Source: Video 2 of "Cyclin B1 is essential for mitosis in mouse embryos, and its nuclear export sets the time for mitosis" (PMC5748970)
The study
The authors film early mouse embryos from crosses of Cyclin B1 heterozygous mice, cultured in a multiwell imaging chip and genotyped by PCR after filming. They ask whether and when Cyclin B1 is needed for cell division, and what its location in the cell does.

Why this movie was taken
It follows the chromosomes in embryos with and without the Cyclin B1 gene. Zygotes were injected with mRNA for histone H2B-RFP, which labels DNA (shown in grey). Left panel (+/+): wild-type embryo. Right panel (-/-): Cyclin B1-null embryo. Filming starts at the late two-cell stage, on a spinning-disk confocal with a 63x objective. The printed clock is in hours:minutes and runs from 00:00 to 40:10; frames appear to be about 10 min apart (the paper gives 8 or 10 min for most movies). No scale bar is visible in the frames shown. Divisions are not synchronous between cells or between embryos of one litter.

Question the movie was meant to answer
How do chromosome behaviour and cell division over time compare between wild-type and Cyclin B1-null embryos?

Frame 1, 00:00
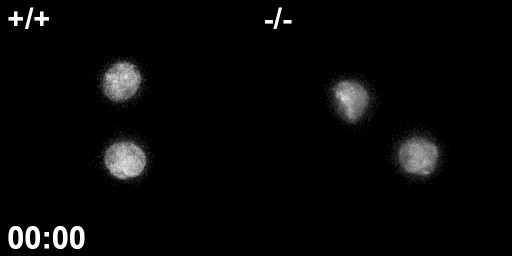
Both embryos are at the late two-cell stage, with each blastomere in interphase, probably the long G2 that precedes the second cleavage. H2B-RFP is built into chromatin, so it shows only the nuclei; the cytoplasm and cell borders are invisible. In each embryo it fills two broad, finely mottled nuclei with no separate chromosomes, so the chromatin is still decondensed and presumably enclosed by nuclear envelopes.

In dividing animal cells, Cyclin B1 accumulates and activates Cdk1, which drives chromosome condensation, envelope breakdown and spindle assembly. The APC/C then marks Cyclin B1 for destruction, allowing the cell to leave mitosis. Cyclins B2 and A2 also bind Cdk1, so the experiment asks whether they can substitute, and for how long.

The null embryo has plainly completed its first cleavage. Its mother was heterozygous, so the egg probably carried Cyclin B1 mRNA or protein made before meiosis removed the functional allele. The mouse embryo's own genome becomes strongly active at the two-cell stage, so the null cells cannot replenish that supply. One null nucleus is wedge-shaped with uneven H2B signal, but a single frame cannot tell a defect from orientation or normal variation. The next divisions will test whether mitotic entry, chromosome segregation or exit fails.

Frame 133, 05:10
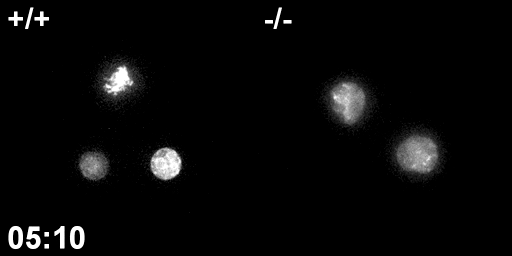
The wild-type embryo has started its second cleavage, one blastomere ahead of the other. The leading cell was still in interphase at 02:40. By 03:30 its chromatin had condensed into separate arms radiating from a cluster, as in prometaphase, so its nuclear envelope had almost certainly broken down. By 04:10 it had separated two compact chromosome masses, only about 50 minutes after the chromosomes first scattered, and by 05:10 these had swollen into round, mottled daughter nuclei. Condensation, segregation and decondensation therefore took less than two and a half hours, consistent with Cdk1 activity rising sharply and then collapsing as the APC/C destroys cyclin. The daughters reach similar sizes, so the dimmer one probably lies deeper or off focus rather than having received less DNA. The sister blastomere is now condensed, in prometaphase, nearly two hours behind.

Both null nuclei remain in interphase, with no individual chromosomes. This fits slow Cdk1 activation, but litter asynchrony could equally explain it. The wedge-shaped nucleus keeps its bright ridge for these five hours, so the ridge is not early condensation.

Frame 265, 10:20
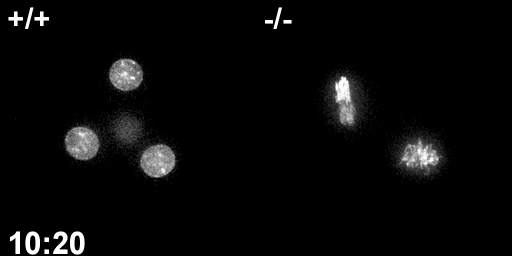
The null embryo has now entered mitosis in both blastomeres, and one is already leaving metaphase. By 09:30 the leader holds separate condensed chromosomes, while its neighbour is in prophase, with threads still confined to a round nucleus. At 10:10 the leader's chromosomes are gathered, with arms trailing to both sides; at 10:20 they form a narrow bar pinched at its middle, its chromosome arms running lengthwise. This is probably early anaphase, with two sister sets starting to part along the bar, one brighter because it lies nearer the focal plane. The other blastomere is in prometaphase. Enough Cdk1 is therefore active to condense and align chromosomes, probably through residual maternal Cyclin B1, Cyclin B2 or A2. Entry is over four hours later than in the slower wild-type blastomere and about six later than in the faster one, though litter asynchrony remains possible.

The wild-type embryo has completed its second cleavage: the lagging blastomere aligned its chromosomes by 06:00 and had formed daughter nuclei by 06:50, one lying deep. All four nuclei then stay in interphase, with bright foci, probably heterochromatin.

The wedge-shaped null nucleus gradually rounded and lost its ridge before dividing, so its shape was no bar to mitosis.

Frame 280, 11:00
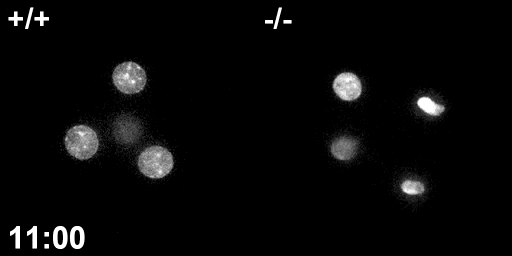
The null embryo segregates its chromosomes in both blastomeres, so four nuclei's worth of chromatin now form. The leader's sister sets, just parting at 10:20, are two well-separated masses by 10:30. The follower goes from loosely gathered chromosomes at 10:30 to two sets with arms trailing between them at 10:40, then compact, widely separated masses by 10:50. No lagging chromosome or persistent bridge is evident.

Separase has therefore presumably cut cohesin after the APC/C destroyed securin, and Cdk1 activity must have fallen, because the leader's daughters have swollen into round nuclei while the follower's are still compact. The dimmer leader daughter probably lies deeper.

Once entered, this mitosis runs at the wild-type pace: about 50 to 60 minutes from scattered chromosomes to anaphase in both embryos. Residual maternal Cyclin B1 or other cyclins therefore probably suffice. The wild-type nuclei remain in interphase.

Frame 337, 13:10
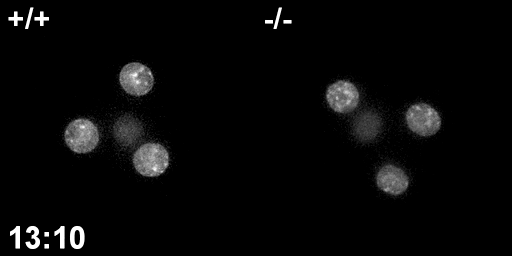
The null embryo has finished leaving mitosis and now has four interphase nuclei, so it has reached the four-nucleus stage without Cyclin B1 genes of its own. The follower's daughters changed fast at first: compact at 11:00, they were smooth, rounded nuclei by 11:20. This fits Cdk1 being off and phosphatases reversing its work, so that chromatin loosens and rebuilt envelopes import protein. Slower growth followed, and bright foci emerged, probably heterochromatin regrouping, first in the earlier-dividing cell's in-focus daughter. The signal dims as the chromatin spreads through a larger volume.

No micronuclei are visible, which supports accurate segregation. The null nuclei draw closer together, one fading as it probably sinks deeper, as if the blastomeres were packing into a tetrahedron; cell borders are unlabelled, so cytokinesis is only inferred.

The wild-type nuclei stay in interphase with little change. The stricter test for the null cells is their next mitotic entry, when the maternal supply should be lower.

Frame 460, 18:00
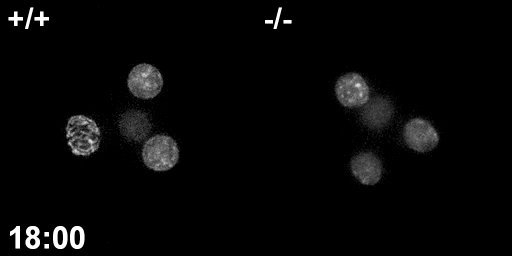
The wild-type embryo begins its third cleavage, with one of its four blastomeres entering mitosis. Its nucleus was still mottled at 17:10, but by 18:00 its chromatin had resolved into distinct threads with dark gaps between them. They still fill a compact oval, many following its edge, so this is probably late prophase, with chromosomes bound to an envelope that is intact or just failing. This cell came from the blastomere that divided first, so its chromosomes have condensed again nearly 14 hours after their last anaphase. So abrupt a switch fits Cyclin B1-Cdk1 crossing its activation threshold and condensin compacting the DNA. In the upper blastomere the bright foci gradually become less distinct, perhaps as G2 chromatin reorganises, though a focus shift could do the same.

All four null nuclei stay in interphase. The sharpest keeps its foci, while two others dim and blur, probably sinking deeper as the blastomeres pack. They divided only about 7.5 hours ago, so this is not yet a delay: at this wild-type cell's pace they would enter mitosis at about 24:20 to 24:40.

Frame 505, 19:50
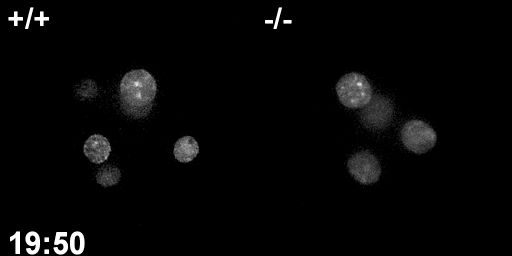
The wild-type embryo completes two of its four third-cleavage divisions, going from four nuclei to six. In the leading blastomere, threads at 18:00 became short separate chromosomes by 18:20, so its envelope had broken down, and by 18:40 anaphase had parted them into two masses. A second blastomere followed about 40 minutes behind: prometaphase at 18:40, a ragged plate by 19:10, and two compact, well-separated masses by 19:30. Such fast entry and exit fits Cdk1 switching on sharply, then falling once APC/C destroys cyclin B1 and securin. By 19:50 the daughters have rounded and loosened, and are smaller than the undivided nuclei, as expected just after division. The dim ones probably lie deeper.

The other two wild-type nuclei remain in interphase. The upper one shows sharp foci again, so their earlier fading was probably focus rather than G2 reorganisation.

All four null nuclei stay in interphase, little changed. About nine hours after their anaphase, that is still not a delay.

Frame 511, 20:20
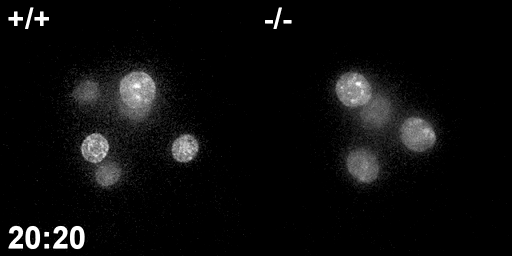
The wild-type embryo's newest nuclei are settling into interphase. No further blastomere enters mitosis, so it still has six nuclei. The right-hand daughter has grown slightly and its chromatin has gone from fairly smooth to granular, as expected when chromosomes loosen inside a rebuilt envelope that is importing protein. Its neighbour across the embryo barely grows, but its H2B now forms a network with curved strands around darker gaps. These gaps are probably nucleolar precursor bodies with chromatin gathering at their surface, although a small focus shift could also expose them. Both daughters should be in G1 or early S phase, with APC/C activity keeping cyclin low at first.

The two undivided wild-type nuclei keep their size and bright foci, with no threads, so they have not reached prophase. The four null nuclei are also unchanged, about 9.5 hours after anaphase and still inside the wild-type interphase length. H2B signal and background haze rise together in both embryos, so the brightening is an imaging effect, not condensation.

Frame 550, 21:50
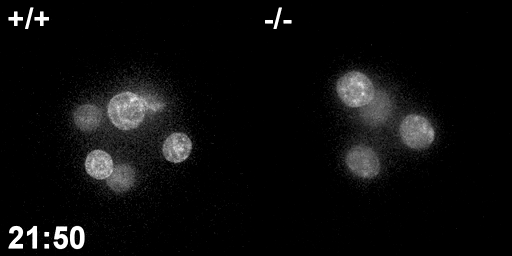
A third wild-type blastomere has probably entered mitosis. The deep nucleus overlapping the large upper one was a smooth, rounded blur until 21:10. At 21:20 it is hidden or out of focus, and from 21:40 an irregular, tapering chromatin mass emerges beside the upper nucleus. The H2B haze around the pair also spreads, as if envelope breakdown had released unbound H2B, though defocused chromosomes could do the same. This is probably prometaphase or metaphase; no plate or anaphase is resolved. The upper nucleus keeps a round outline but trades bright foci for a network with a clear rim: early prophase, or another optical plane. The four smaller nuclei remain in interphase, slightly larger.

This blastomere came from the later second-cleavage division, about 15 hours before it entered mitosis, against 14 to 14.5 hours for the two that went first. Interphase length therefore varies between sisters of one embryo, and normal null entry could come after 25:00. The four null nuclei still show no condensation about 11 hours after anaphase, which is not evidence of a block.

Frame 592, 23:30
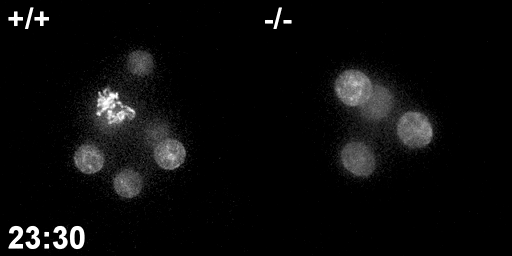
The wild-type embryo completes its third blastomere's division, reaching seven nuclei, and its last undivided blastomere enters mitosis. By 22:10 a compact chromatin mass lies well away from the large upper nucleus, with a faint, deeper smudge on the opposite side that is probably its sister. This supports the mitosis I inferred at 21:50. The compact daughter rounds and dims by 22:30 as its chromatin decondenses.

The upper nucleus regained its foci at 22:10–22:40, so its earlier network was not early prophase but probably another optical plane. True prophase follows: chromatin coarsens at 23:00 and forms distinct clumps within a round outline at 23:10. By 23:30 bright, separate chromosomes form an irregular cluster, so the envelope has broken down. This prometaphase, about 30 minutes after coarsening, fits steep Cyclin B1-Cdk1 activation.

All four null nuclei remain in interphase, about 13 hours after anaphase. The last wild-type blastomere waited at least 16 hours, so this is still not a proven delay.

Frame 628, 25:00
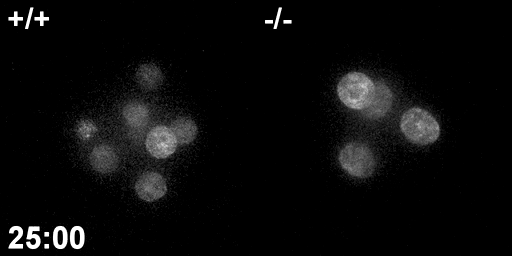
The last undivided wild-type blastomere probably completes its third cleavage, bringing the embryo to eight cells. Its loose chromosomes reorganise into a rosette by 24:00, with arms pointing outward by 24:10. This is probably late prometaphase or metaphase seen along the spindle: kinetochores gather centrally while polar ejection forces push the arms outward.

By 24:30 the rosette is gone and only a deep, compact blur remains, as expected if APC/C-triggered anaphase drew the two sets out of the focal plane. That blur spreads into a rounder nucleus by 25:00, fitting decondensation after Cdk1 activity falls. A small, granular chromatin mass now at the embryo's edge is probably its sister, although it could be a polar body. Anaphase was not resolved, and only seven chromatin bodies are visible.

All four null nuclei remain in interphase, about 14.5 hours after anaphase. One has a clearer chromatin ring, probably around a nucleolar precursor, and another is slightly larger, but neither shows threads. The slowest wild-type interphase was longer, so a block remains unproven.

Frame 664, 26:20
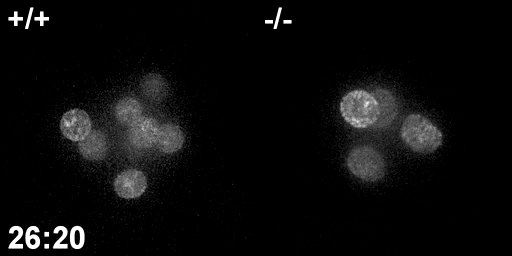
The wild-type embryo has no new mitosis: all of its visible nuclei are in interphase. The small granular body at the embryo's edge reaches the size of its neighbours by about 25:40, with a clear outline, chromatin strands and dark gaps that are probably nucleolar precursors. That settles the doubt at 25:00: it is a blastomere nucleus, not a polar body. Decondensation and protein import after mitosis would enlarge it, but it was already sharp and granular when small, so much of this apparent growth may be the nucleus rising into the optical section. The central nucleus blurs from 25:50 without condensing, probably by leaving that section. Seven nuclei remain distinguishable, so the eighth is still inferred.

All four null nuclei also stay in interphase, nearly 16 hours after anaphase. The sharpest loses its central ring and shows a coarser network with bright clumps. This could be late-G2 reorganisation before prophase, but earlier focus shifts looked similar, and no threads have formed. The null interphase now approaches the wild-type maximum, without yet clearly exceeding it.

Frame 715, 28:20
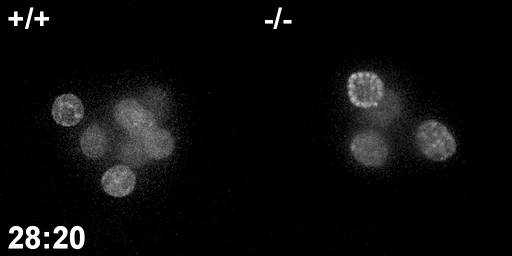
One null blastomere begins condensing its chromosomes but stalls in a prophase-like state. Its coarse network, which I had left open at 26:20, was probably early condensation: by 27:00 it has sharpened into separate bright clumps, and by 27:20 into short threads and beads. The chromatin then collects at the rim, leaving a beaded shell around a dimmer interior by 28:00. The outline becomes squarer but stays closed and barely changes in size, so the envelope is probably intact and anchoring chromosomes at its inner face.

The attempt is not late: it starts about 16 hours after this cell's last anaphase, within the 14 to 17 hours the wild-type blastomeres took. What fails is the next step. The last wild-type blastomere went from coarsening to prometaphase in about 30 minutes; this cell has spent at least 80 without scattering its chromosomes. Cyclin A2 or B2 with Cdk1 may support condensation, while too little Cyclin B1-Cdk1 remains to break down the envelope. In a human cell line, cells lacking both B cyclins could still begin mitosis, and some never broke down their envelopes (PMC7265243). The softer beads at 28:20 could reflect slight decondensation or a focus shift.

The other three null nuclei and the visible wild-type nuclei remain in interphase.

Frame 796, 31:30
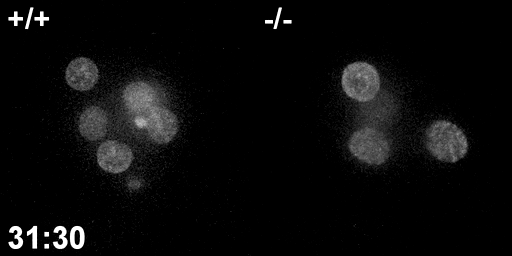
The null blastomere that stalled in prophase has backed out of it without dividing. Its beaded chromatin shell softens by 28:50, and by 29:50 the nucleus is rounder and finely mottled, at almost the same size. It stays single, with no scattered chromosomes or anaphase, so this looks like a return toward G2 behind an intact envelope rather than exit from a completed mitosis. Without Cyclin B1, Cdk1 activity probably could not reach the level needed for envelope breakdown, and phosphatases such as PP2A may have reversed the condensation. In a human cell line, cells lacking B cyclins whose PP2A-B55 could not be restrained also lingered in prophase with closed envelopes, then returned to interphase (PMC7265243). The right-hand null nucleus also coarsens into bright clumps and rim beads by 29:50–30:30. These soften in part by 31:20–31:30, with rim beads still present, perhaps a weaker version of the same attempt. About 21 hours after anaphase, all four null cells have exceeded the longest wild-type interphase of about 17 hours, so the delay is now clear.

The wild-type embryo has probably begun its fourth cleavage: between 31:20 and 31:30 a deep, blurred nucleus is replaced by two compact masses lying apart, probably sister chromatin sets, the fainter one out of focus.

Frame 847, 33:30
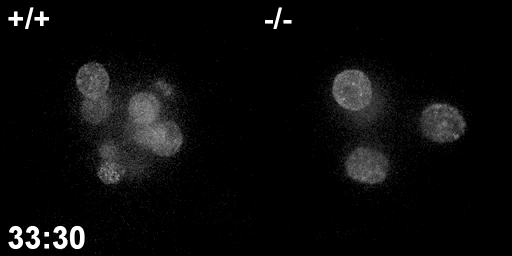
The wild-type embryo carries another blastomere through its fourth cleavage, while the null cells still cannot commit to mitosis. The lower wild-type nucleus coarsens into prophase clumps by 32:30, and by 32:40 its bright, separate chromosomes lie in a ragged cluster, so the envelope has broken down within ten minutes. They spread into a rosette at 33:00; by 33:10 the chromatin forms two close masses, probably anaphase, and by 33:30 two small daughters, one granular and one blurred. This fits Cyclin B1-Cdk1 rising steeply and APC/C quickly ending its activity. The compact masses at 31:30 spread and dim, supporting that earlier division. An irregular, granular body newly visible at the embryo's edge beside the deep nuclei could be a daughter set from a hidden division, or a nucleus or polar body entering focus.

The right-hand null nucleus condenses again, forming distinct bright clumps by 31:50–32:30; its centre looks softer by 33:30, but beads persist along the rim. Its outline stays closed, so residual Cdk activity probably supports partial, reversible condensation but not envelope breakdown. No null cell divides, about 23 hours after anaphase.

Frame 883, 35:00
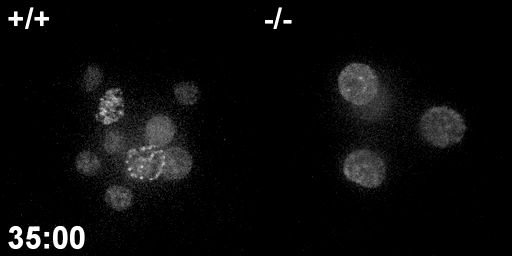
The wild-type embryo sends more blastomeres through its fourth cleavage, each passing quickly from prophase to exit. The granular edge body shrinks to a compact, bright mass by 33:40, then rounds, swells and dims by 34:20, as chromatin does on leaving mitosis. It is therefore probably a daughter from a division hidden deeper in the embryo, not a polar body. The nucleus below the upper-left one loses its round outline to a bright, ragged mass by 34:00. By 34:40 two compact bodies lie on either side of the neighbouring nucleus, probably sisters after an unresolved anaphase, and both are rounder and dimmer by 35:00 as chromatin decondenses. That neighbour, still mottled at 34:40, is now an irregular cluster of bright chromosomes, so its envelope has probably just broken down. A third nucleus shows beads along a closed rim, as in prophase.

That beaded shell resembles the null cell's at 28:00, so it is probably a normal intermediate; the null defect is failing to advance beyond it, consistent with insufficient Cyclin B1-Cdk1. The right-hand null nucleus keeps some clumps until 34:40, then softens. No null cell divides, over 24 hours after anaphase.

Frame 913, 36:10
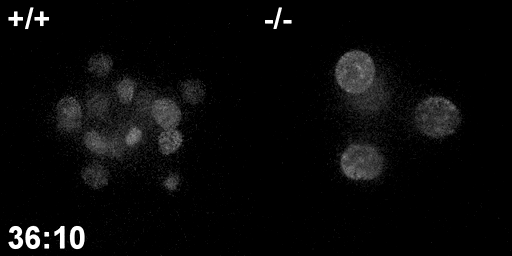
Three wild-type blastomeres run through mitosis almost together. The prophase nucleus loses its beaded rim within ten minutes: by 35:10 its chromosomes have scattered and moved inward, so the envelope has broken down. They form a ragged plate by 35:30, and the compact mass at 35:40 is probably one anaphase set. The upper-left cluster also aligns by 35:30 and looks ring-like at 35:40, perhaps a plate turned face-on; at 35:50 two compact masses lie on opposite sides of its place, so its sister sets have probably parted. A smooth neighbouring nucleus becomes irregular, condensed chromatin at 35:30 and an edge-on plate at 35:50. By 36:00 that plate is replaced by two compact masses, one on each face, as expected of the third anaphase. No condensed clusters then remain in view, only small compact masses and rounded nuclei, which fits Cdk1 shutting off after APC/C destroys cyclin. One larger nucleus on the same side has not divided.

This rapid step beyond the beaded shell strengthens the case that the null cell failed at a normal intermediate, probably for lack of Cyclin B1-Cdk1. The null nuclei stay rounded and mottled, still undivided over 25 hours after anaphase.

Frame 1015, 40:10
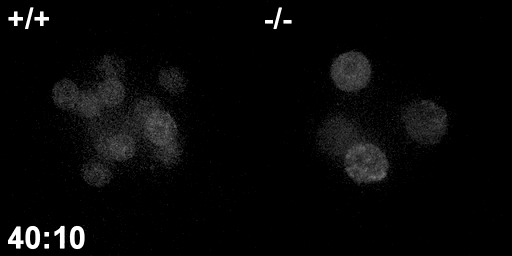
The wild-type embryo finishes its current round of divisions and returns to interphase, while the null embryo ends the movie at four nuclei. The compact central wild-type mass becomes a larger, rounded nucleus with a chromatin network by 36:40, as expected once Cdk1 is off and the rebuilt envelope imports protein. At least thirteen nuclei are distinguishable by 37:00, including one larger nucleus that has not divided in this round; later ones overlap and dim, so fewer countable nuclei need not mean cell loss. Their crowding may reflect compaction, but cell borders are unlabelled. No clear new mitosis follows.

The four null nuclei remain large and rounded about 29.5 hours after anaphase. The deep one shifts from beside the upper nucleus toward the lower one, which shows bright rim clumps from about 38:20 to 40:10, perhaps another weak condensation attempt, but no scattered chromosomes. Repeated partial condensation without division fits exhausted maternal Cyclin B1, with other cyclins unable to sustain mitotic entry. One embryo pair cannot prove that cause or a permanent arrest.

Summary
Cyclin B1 with Cdk1 drives chromosome condensation, envelope breakdown and spindle assembly; the APC/C then destroys cyclin so cells can exit. H2B-RFP shows only the chromatin part of this cycle. The wild-type embryo made its second cleavage between about 03:20 and 06:50. Its third ran from 18:00 to about 24:30, one blastomere after another, to a probable eight cells, each entering 14 to 17 hours after its last anaphase. A fourth round ran from about 31:00 to 36:10; seven of the eight blastomeres probably divided, leaving at least thirteen distinguishable nuclei. Each cell passed quickly from condensation to decondensed daughters.

The null embryo entered its second cleavage at about 09:20 and segregated its chromosomes without visible error by 10:50, probably using maternal Cyclin B1, perhaps with other cyclins. It then stayed at four nuclei until 40:10. One nucleus condensed into a beaded shell (26:20–28:20), then decondensed by 29:50. Another stayed partly condensed, with fluctuations, from about 29:00 to 34:40, then softened. Neither scattered its chromosomes, so their envelopes probably stayed closed.

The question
The movie answers clearly for this pair: the wild-type embryo keeps dividing, whereas the null embryo divides from two to four nuclei and then stops through the end of filming. Frames 10:20–11:00 show the successful null division; 13:10, 23:30, 31:30 and 40:10 show four null nuclei while wild-type nuclei multiply. Frames 27:00–29:50 place the failure before envelope breakdown, after partial condensation.

The study's Video 1, a transmitted-light pair, shows the same outcome: the null embryo cleaves into four cells and stays there to the end of filming, while its wild-type partner goes on to divide and compact.

It answers only partly why. Cyclin levels, Cdk1 activity, envelopes and cell borders are unlabelled here, so maternal depletion is inferred. Two filmed pairs cannot establish penetrance, and a very long delay after 40:10 remains possible. Cyclin B1's location is not addressed.

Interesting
1. Null nuclei condense and then back out. Partial Cdk1 activity may start prophase without becoming self-sustaining, letting phosphatases reverse it. The reversal is fairly certain in one nucleus, but its cause is not. Human cells lacking B cyclins, and unable to restrain PP2A-B55, also enter a prophase-like state and revert without envelope breakdown (PMC7265243). Film a Cdk1 sensor with a lamin marker, then add Cyclin B1 mRNA or inhibit PP2A.

2. The first null attempt comes on time. It starts about 16 hours after anaphase, inside the wild-type range of 14 to 17 hours, and by then its nucleus has grown about as large as the last wild-type nucleus was before its third cleavage. The cell therefore probably reaches late G2 normally and fails at commitment rather than at growth or timing. Confidence is moderate, because only one nucleus condensed fully and sizes come from single optical sections. Measure nuclear volume in 3D, DNA content and EdU uptake.

3. The null second mitosis starts about six hours later than in wild type but takes the same 50 to 60 minutes from scattered chromosomes to anaphase. Low cyclin might delay commitment more than execution. The lateness is probably mostly litter asynchrony, since in Video 1 the null blastomeres cleave only about one to two and a half hours after the wild-type ones. Compare many genotyped littermates, and deplete maternal Cyclin B1 by degrees.

